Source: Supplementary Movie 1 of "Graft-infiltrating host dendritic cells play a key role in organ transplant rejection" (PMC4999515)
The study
The authors transplant hearts or kidneys between mouse strains and use flow cytometry, tissue staining, intravital imaging and cell depletion to study recipient (host) dendritic cells (DCs) in the graft and their relation to effector T cells.

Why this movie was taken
It images host DCs and transferred T cells together in a living, anaesthetised mouse. The F1 donor kidney expresses ovalbumin (OVA). The B6 recipient is a mixed bone marrow chimera with two DC types: H2-Kb+/+ (GFP, green), which have the MHC molecule that presents the OVA peptide to OT-I T cells, and H2-Kb-/- (YFP, yellow), which lack it. OT-I effector T cells (red, CellTracker dye) were transferred 6 days after transplantation and imaged one day later. Blood is cyan (Evans Blue). Intravital two-photon microscopy, 512 × 512 × 25 µm volume, 61 time points about 30 s apart, played at 5 frames/s. Scale bar 50 µm. The file opens with a title card. A time colour bar is at lower right; its use is not explained.

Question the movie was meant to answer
Where are the OT-I cells relative to the vessels and the two DC types, and how do they behave over time?

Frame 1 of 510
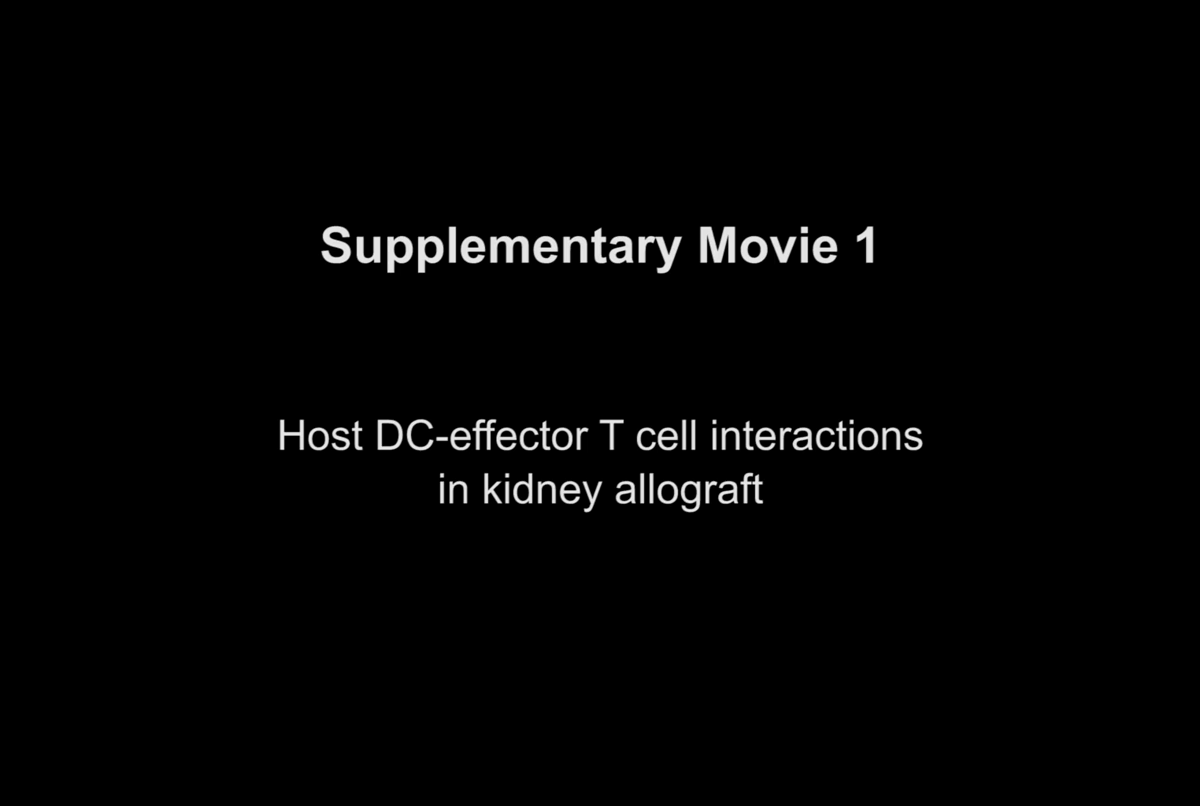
A transplanted kidney under immune attack is the system here. Its tubules are wrapped by peritubular capillaries, and recipient leukocytes leave these vessels to enter the narrow interstitium. Host DCs, which in such grafts largely derive from recruited monocytes, can take up donor proteins and cross-present their peptides on MHC class I. OT-I cells are CD8 T cells whose receptor recognises an OVA peptide held by H2-Kb. In other tissues, effector T cells crawl at several micrometres per minute and slow or stop when their receptor is engaged, as calcium signalling and integrin adhesion stabilise the contact.

The mixed chimera provides an internal control: GFP DCs can present the peptide, whereas YFP DCs share the same graft but lack their own H2-Kb. Preferential, prolonged OT-I contact with GFP DCs would therefore point to cognate recognition rather than crowding or general adhesion. Two complications are that F1 graft cells may themselves display OVA on H2-Kb, and that YFP DCs might acquire donor MHC. Evans Blue marks the blood, helping separate T cells inside vessels from those outside.

This frame is only the title card, so the positions and behaviour of the cells, about a week after transplantation, cannot yet be judged.

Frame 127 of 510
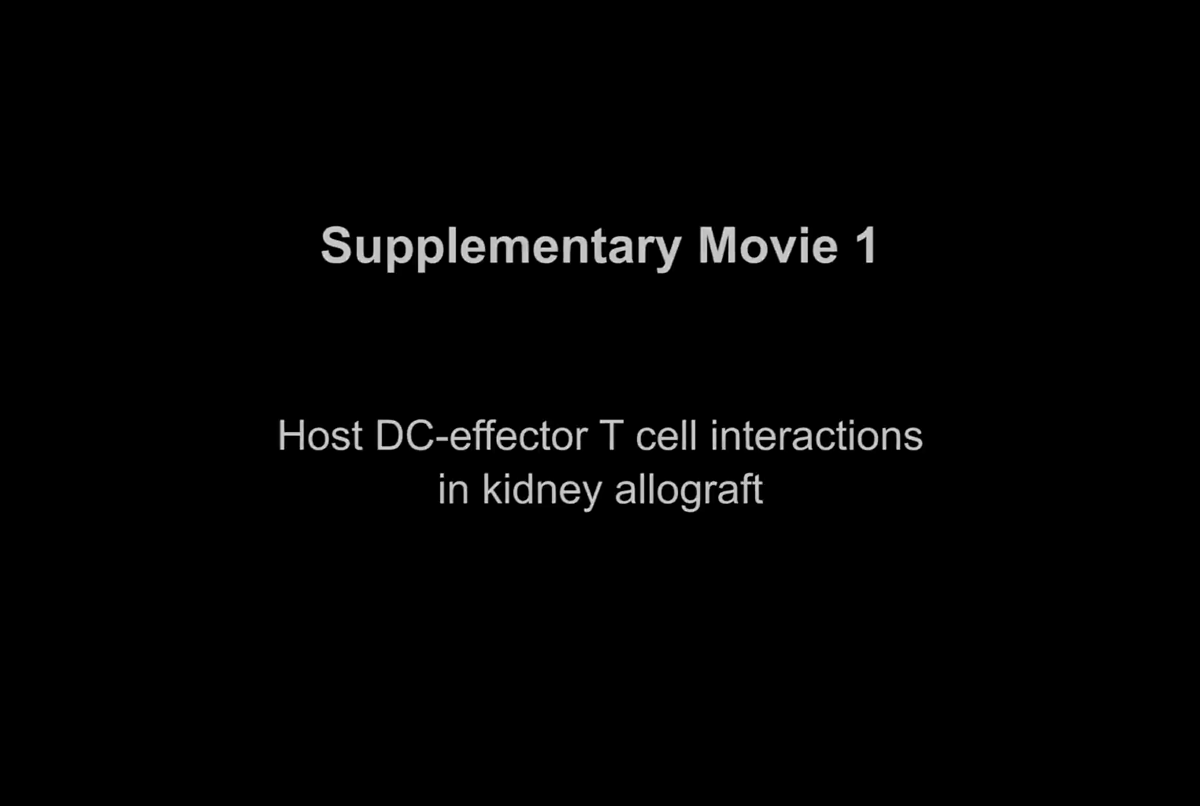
No graft tissue has been shown yet: the title card is still up and only fading, so this stretch holds no information about the OT-I cells, either DC population or the vessels, and none of the imaged half hour (61 time points about 30 s apart) can be assumed to have passed.

The expectations set out earlier therefore stand untested. When the kidney appears, the first thing to settle is whether the OT-I cells have left the Evans Blue-filled capillaries, because a T cell still inside a vessel can be held by endothelium and need not be reading antigen on an interstitial DC. For those outside, the useful measure is how long each stays against a GFP or a YFP DC, since in a crowded interstitium a single snapshot of touching cells cannot separate recognition from chance proximity.

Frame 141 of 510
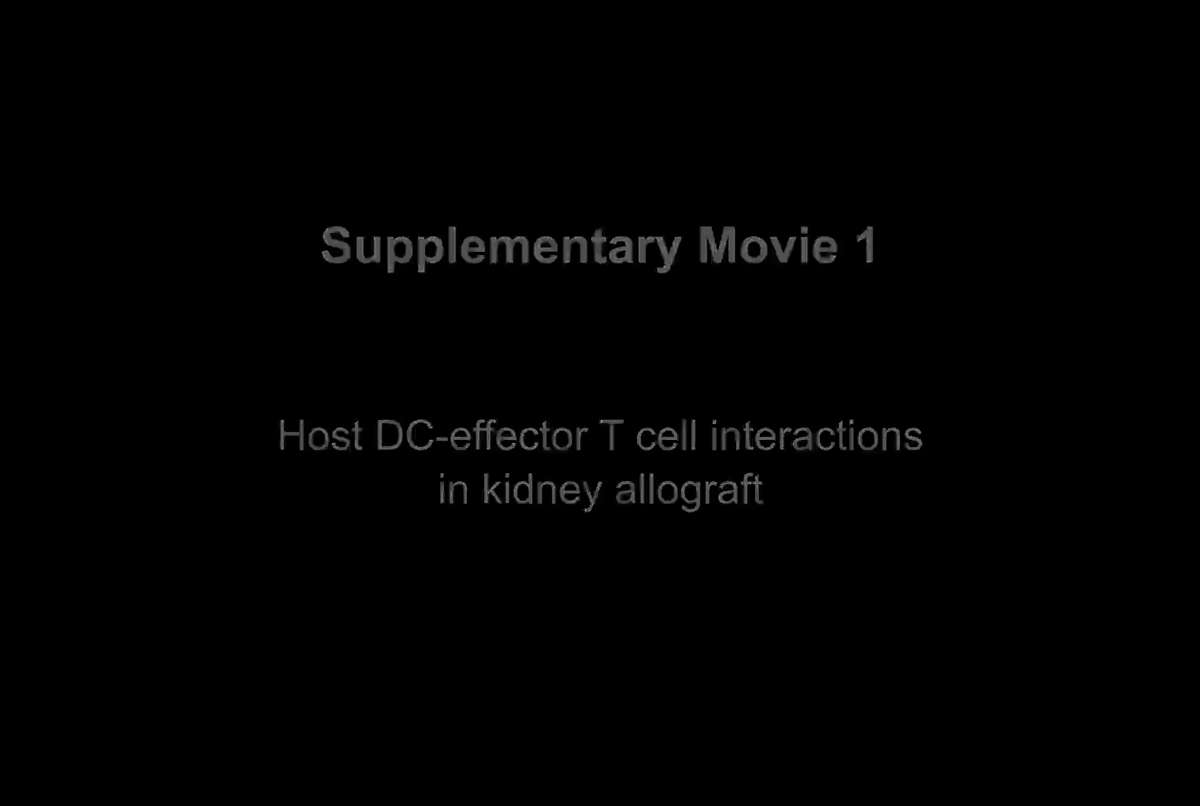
The graft, the OT-I cells and both DC populations remain unseen: only the title card is on screen, fading further, so this interval records no biological time and neither supports nor weakens the idea that OT-I cells recognise antigen on GFP DCs.

One point will help in reading the first tissue frames. The OT-I cells were transferred as effectors a day before imaging, so those found in the kidney will already have had hours to arrest in capillaries, cross the endothelium and meet DCs. The recording will therefore probably open on encounters already under way, and a contact present at the start will have an unknown beginning; its visible duration is only a minimum. At about 30 s per time point, a T cell crawling at several micrometres per minute would shift by only a few micrometres between images, so individual cells should be traceable if the tissue holds still.

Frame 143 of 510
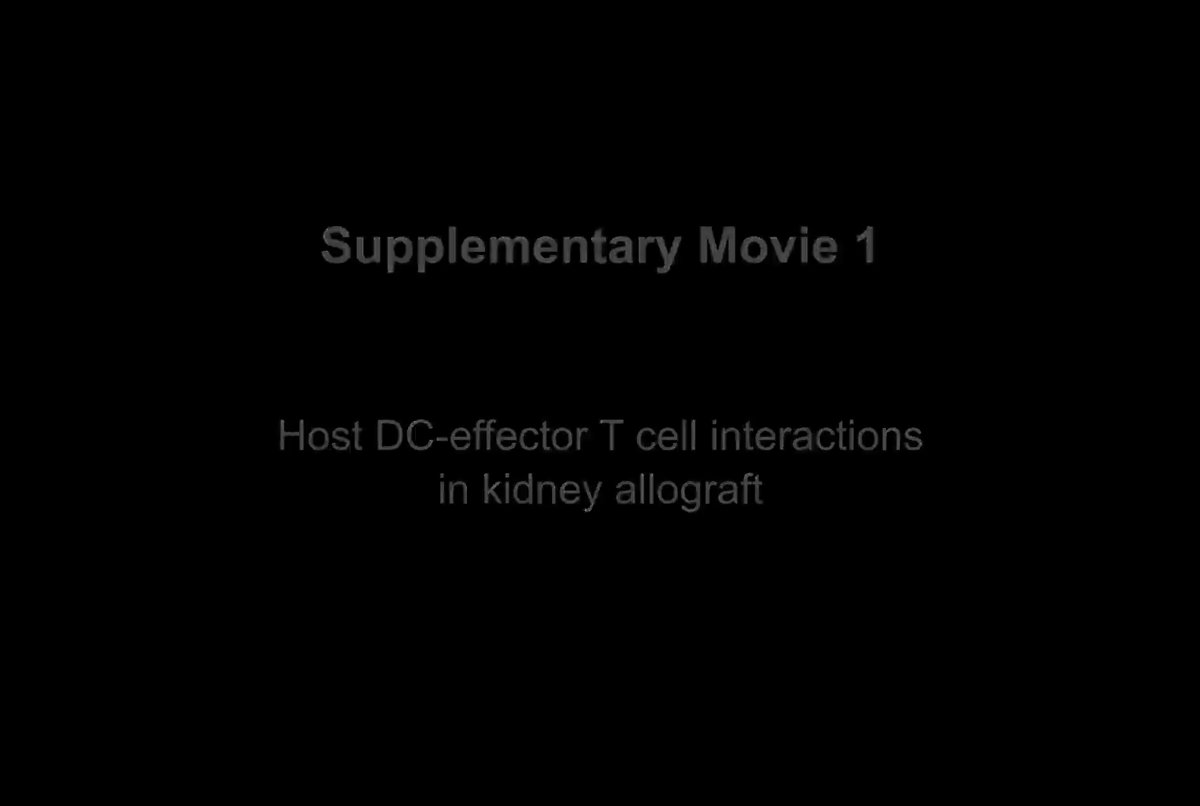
The kidney graft, the OT-I cells and the host DCs are still out of view, because the title card is only fading a little further. The interval therefore carries no biological time, and the questions about T cell position and DC contact remain exactly where they were.

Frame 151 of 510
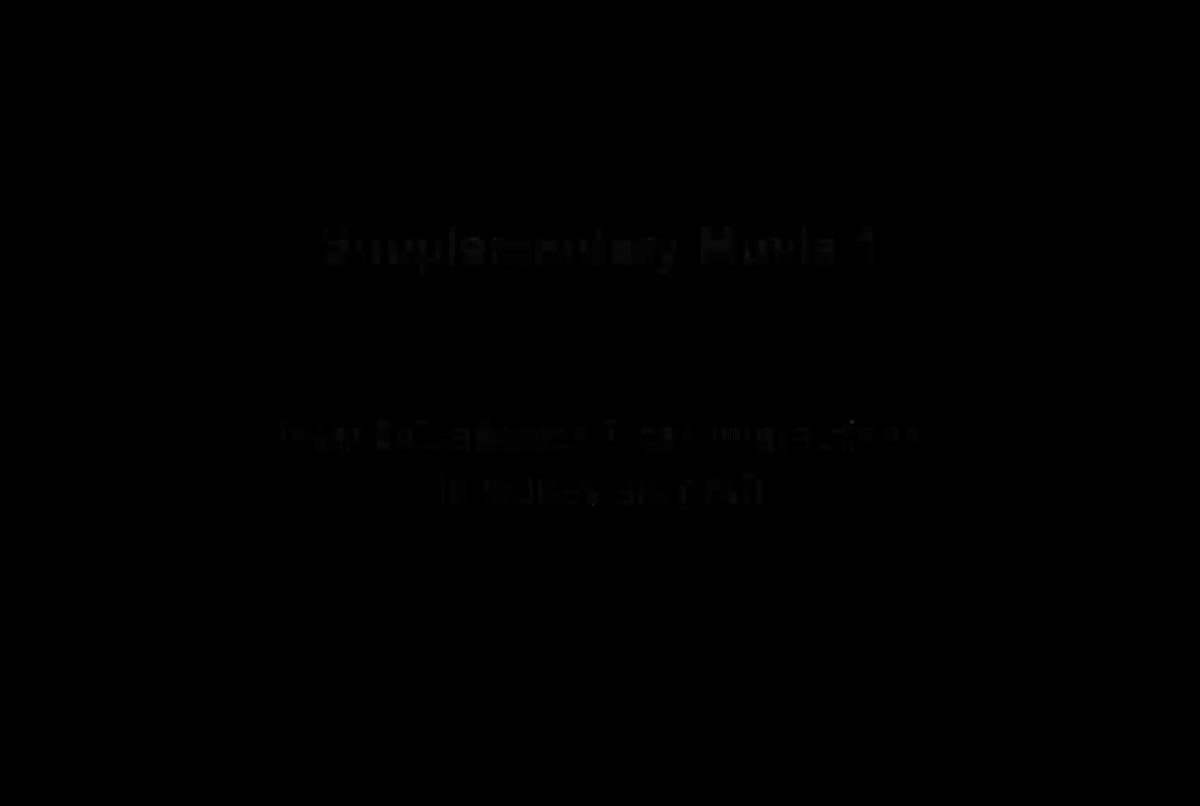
No cell, vessel or tubule of the graft has come into view: the title card has now faded almost to black, and no tissue signal shows behind it. The OT-I cells and the two DC populations therefore went unobserved over this interval, which adds no biological time and leaves the question of antigen recognition on GFP DCs as open as before.

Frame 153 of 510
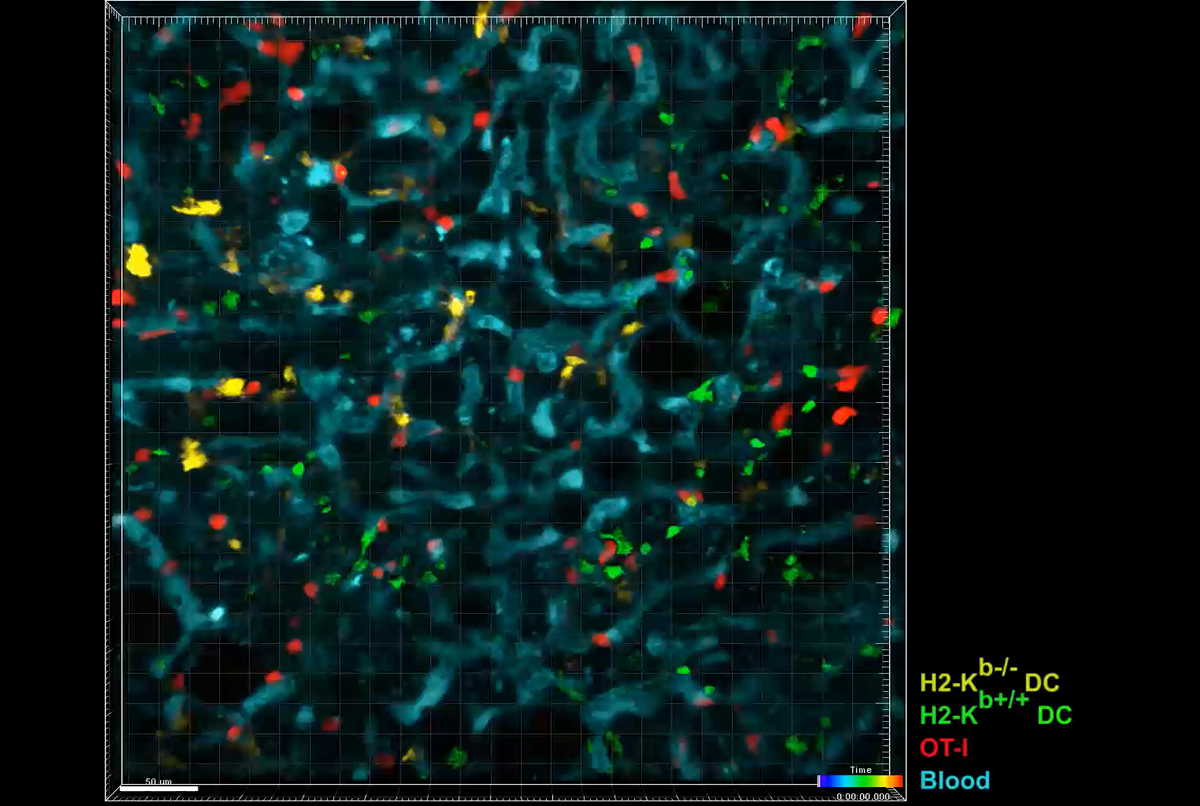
The rejecting kidney comes into view with OT-I cells already spread through it, consistent with effectors that homed there during the previous day. Evans Blue fills a winding peritubular capillary network around dark spaces, probably tubules. Many OT-I cells sit beside these vessels or in dark gaps, suggesting they have left the blood, while some overlap the dye and could still be intravascular, since a projection through 25 µm stacks cells lying at different depths.

Both host DC types have entered the graft, but unevenly: YFP DCs gather mostly on one side and GFP DCs mostly on the other and in the lower half. A T cell's chance of meeting each type therefore differs by neighbourhood, which any comparison must allow for. OT-I cells adjoin both, one against a compact YFP DC and another among branched GFP DCs, so proximity alone does not require H2-Kb. The clock reads zero and nothing has moved, so no contact can yet be timed.

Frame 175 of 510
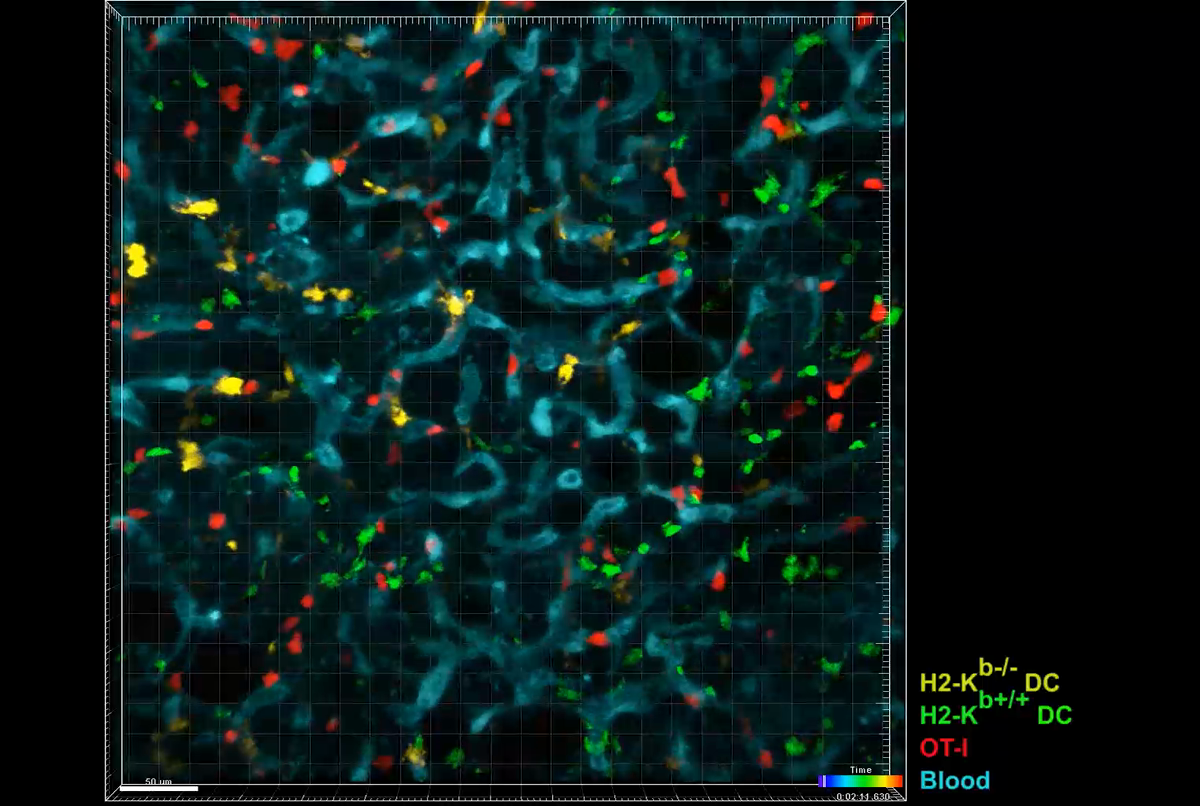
Over these two minutes OT-I cells behave as a mixed population: most hold position, about one in ten shifts more than 8 µm, and host DCs stay largely in place. In the upper right of the graft, one OT-I cell stretches out of a cluster and separates by roughly 28 µm, about 13 µm per minute, coming up beside a branched GFP DC that was already there; the elongation and speed suggest active migration. Its neighbour stays, against DC signal whose type is uncertain because OT-I overlapping GFP gives a mixed hue. Another remains beside a compact YFP DC, and one at the graft's right margin stays against a GFP DC. Persistence is therefore not yet restricted to H2-Kb-bearing DCs, though two minutes is too short to identify antigen-driven arrest.

A central YFP DC keeps its position while its short processes change, probably sampling its surroundings through actin-driven protrusion. Capillary profiles also change as the tissue shifts in depth, so a second GFP DC that brightens below the cluster, and OT-I cells fading elsewhere, need not be arrivals or departures.

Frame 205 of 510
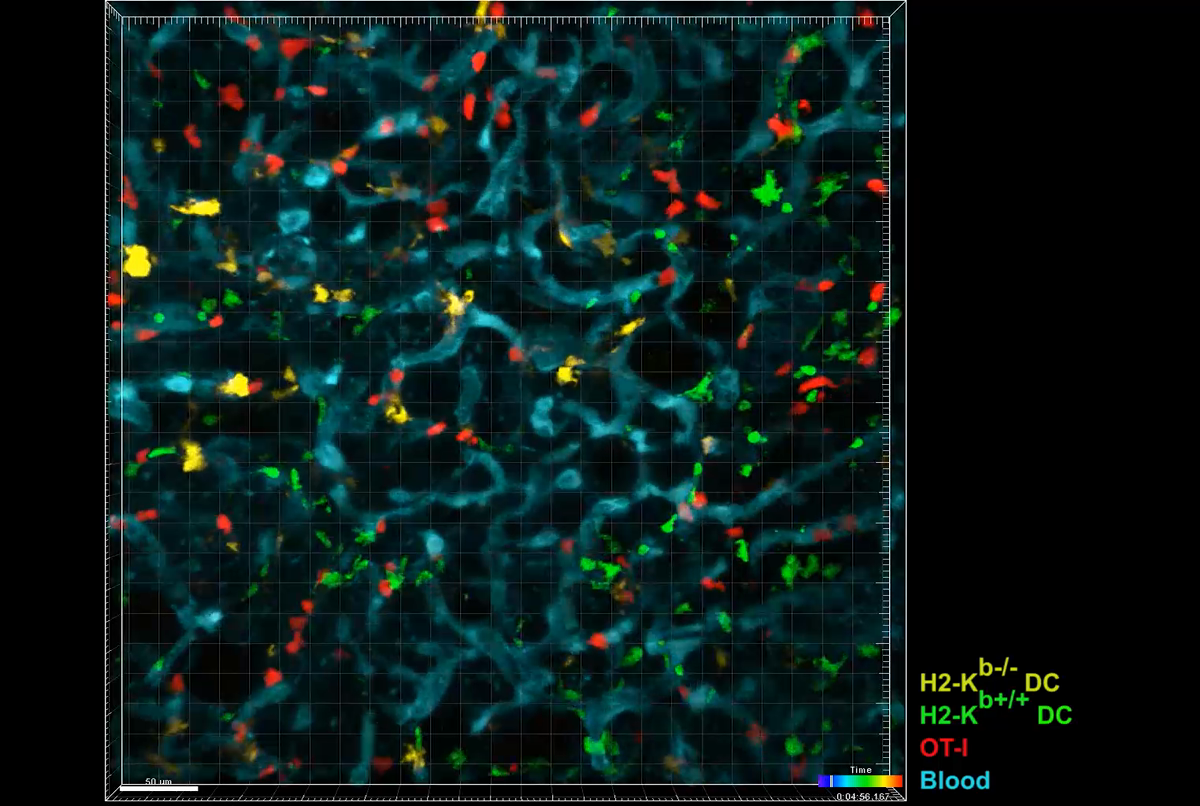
OT-I effectors are still divided between crawling and holding, and the crawlers show that touching a GFP DC does not by itself stop them. In the upper right part of the graft, an OT-I cell leaves small GFP DC profiles and approaches an elongated OT-I cell that keeps its place. It covers roughly 15-20 µm in under three minutes, a typical effector crawling speed. A third OT-I cell brightens and closes in, forming a loose trio, perhaps because tubules and capillaries channel them into the same interstitial gap. At the right margin, the OT-I cell noted earlier beside a GFP DC has also shifted along or away from it.

Meanwhile an OT-I cell still adjoins the compact YFP DC on the left, now for about five minutes. Since that DC lacks its own H2-Kb, adhesion, confinement or antigen on nearby F1 cells could hold the T cell. Most DC bodies stay put while some change outline, as sampling cells would, although depth drift also alters profiles. These few encounters reveal no H2-Kb preference.

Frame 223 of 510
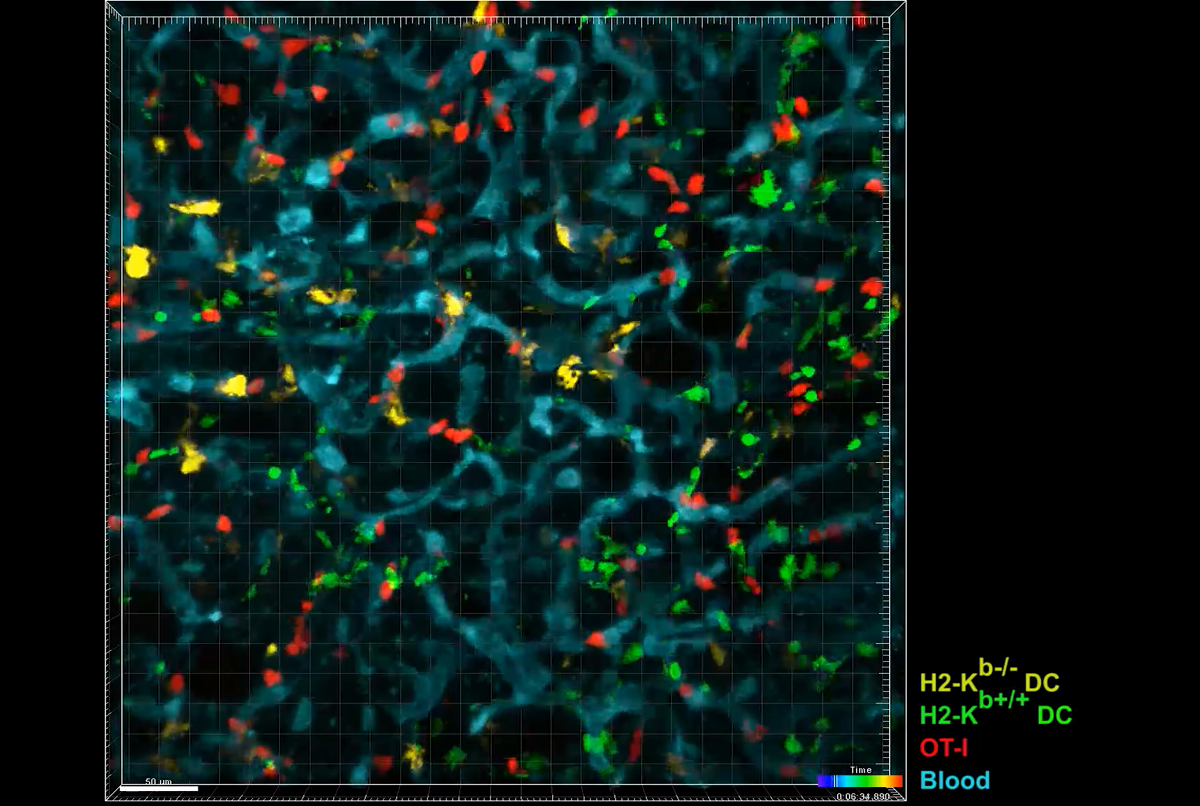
OT-I effectors continue to migrate in bursts while others hold, now over about 1.6 more minutes. The approaching cell in the upper-right trio advances roughly 10-15 µm and sits closer to its neighbours, with no DC body obvious between them. Near the top, another moves about 15-20 µm toward a dim YFP DC, showing that crawlers also enter neighbourhoods lacking host H2-Kb.

Near the right edge, the formerly elongated OT-I cell appears shorter and lies against rounded GFP profiles. It may be pausing to probe for peptide, or turning; this is too brief to call arrest. Another stays against a GFP DC beside an upper-right vessel, while the OT-I cell near the compact left YFP DC remains after about 6.5 minutes. Long association therefore still occurs with both types.

The central YFP DC keeps its body in place as YFP signal broadens around it and reaches nearer a stationary OT-I cell, probably by process extension, though a depth shift could expose another DC's processes.

